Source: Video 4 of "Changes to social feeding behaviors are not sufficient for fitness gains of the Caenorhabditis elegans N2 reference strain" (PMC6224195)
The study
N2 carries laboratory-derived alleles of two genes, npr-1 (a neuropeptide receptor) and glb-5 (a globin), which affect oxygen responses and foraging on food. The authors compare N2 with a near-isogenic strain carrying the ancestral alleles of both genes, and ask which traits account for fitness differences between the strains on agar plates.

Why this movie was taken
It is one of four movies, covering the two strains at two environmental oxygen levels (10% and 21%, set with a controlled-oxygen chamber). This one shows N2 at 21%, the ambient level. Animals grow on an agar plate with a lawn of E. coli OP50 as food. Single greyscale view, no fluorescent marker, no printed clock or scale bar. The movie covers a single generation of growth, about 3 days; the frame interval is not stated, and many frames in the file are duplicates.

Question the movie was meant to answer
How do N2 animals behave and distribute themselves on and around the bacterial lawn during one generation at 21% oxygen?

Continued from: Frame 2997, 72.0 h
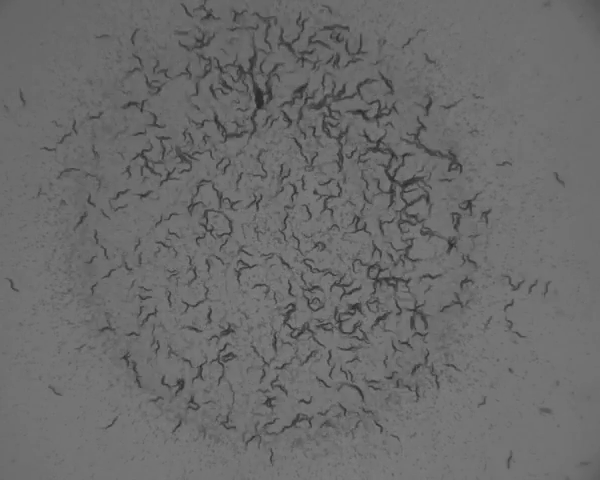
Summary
N2 worms turn a fixed supply of *E. coli* into offspring, and their distribution follows growth, access to food and its depletion. About four founders roam a nearly untouched lawn through 24.4 h. They lengthen by roughly a third to a half in the first day, so they were probably late larvae or young adults at the start. Fixed lines that darken in place on the agar from about 17 h are probably crawling tracks with spreading bacteria. Larvae become visible around the lawn from 27–29 h and nearly encircle it by 40.9 h. They gather at the left and lower-left edge from about 43 h, and by 54.5 h well over a hundred occupy the interior, partly through entry and partly because thinning exposes buried animals. Several hundred are probably feeding by 60.7 h. Their grazing and stirring thin the dense rim from about 51 h; half its shade is gone by 60 h and about three-quarters by 67 h. Most worms are then about three-quarters of full founder length, probably young adults. Specks that multiply from about 50 h and each vanish within hours are probably eggs. The worms crowd a broad outer belt from about 64 h, then spread back through the interior from about 71 h. Most remain on the lawn at 72.0 h.

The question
The movie answers this for adults and large larvae. N2 founders use the whole lawn with brief exits. Their offspring are seen mainly outside it at first, then at the rim and separately across the interior (54.5 h). Later they crowd the outer belt (69.8 h) and disperse more evenly, though the top and right stay crowded (72.0 h). Groups rearrange between views, and no mass leaving occurs. Small larvae may be hidden by bacteria.

The companion movies give a contrast. At 21% oxygen the strain with ancestral *npr-1* and *glb-5* alleles lines its offspring along the rim and later forms thick clumps; at 10% oxygen the same strain disperses much as N2 does at either level. That fits N2's alleles removing a border-and-clump response to high oxygen, but with one plate per condition and the two genes changed together it cannot assign the effect to NPR-1 or GLB-5. Speed, food intake and fitness are not measured.

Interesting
1. Young larvae appear mainly off the lawn before 45 h. The same ring forms in N2 and in the ancestral-allele strain at 10% oxygen, but almost no offspring are off the lawn in that strain at 21%, where they appear at the rim. So leaving the lawn is not a special effect of N2's alleles; avoiding high oxygen may instead hold larvae in the thick, low-oxygen edge. Confidence is moderate, because buried larvae could be missed. Fluorescent larvae with egg positions mapped, in both strains at both oxygen levels, would test this.

2. The outer belt is crowded from about 64 to 71 h, then the interior fills. Worms may track remaining food, or lower oxygen within it. N2 forms a similar belt at 10% oxygen, where the edge should offer less relief, which favours food. Confidence is moderate that the shift is real and low to moderate on its cause. Fluorescent OP50, oxygen microsensors and adding bacteria back to the centre would separate these explanations.

3. Tight stacks become more common late, rising from about 3% of the worm-covered area near 62 h to 10–14% by 72 h, as bodies also become denser. Yet even the most compact bundle, in the upper lawn at about 71.9–72.0 h, is gone in the last frame of the file, minutes later. Crowding on scarce food could explain this without attraction, or hunger might weaken N2's restraint. Confidence is low. Longer, faster imaging with individual tracking, at matched density with and without added food, would test this.

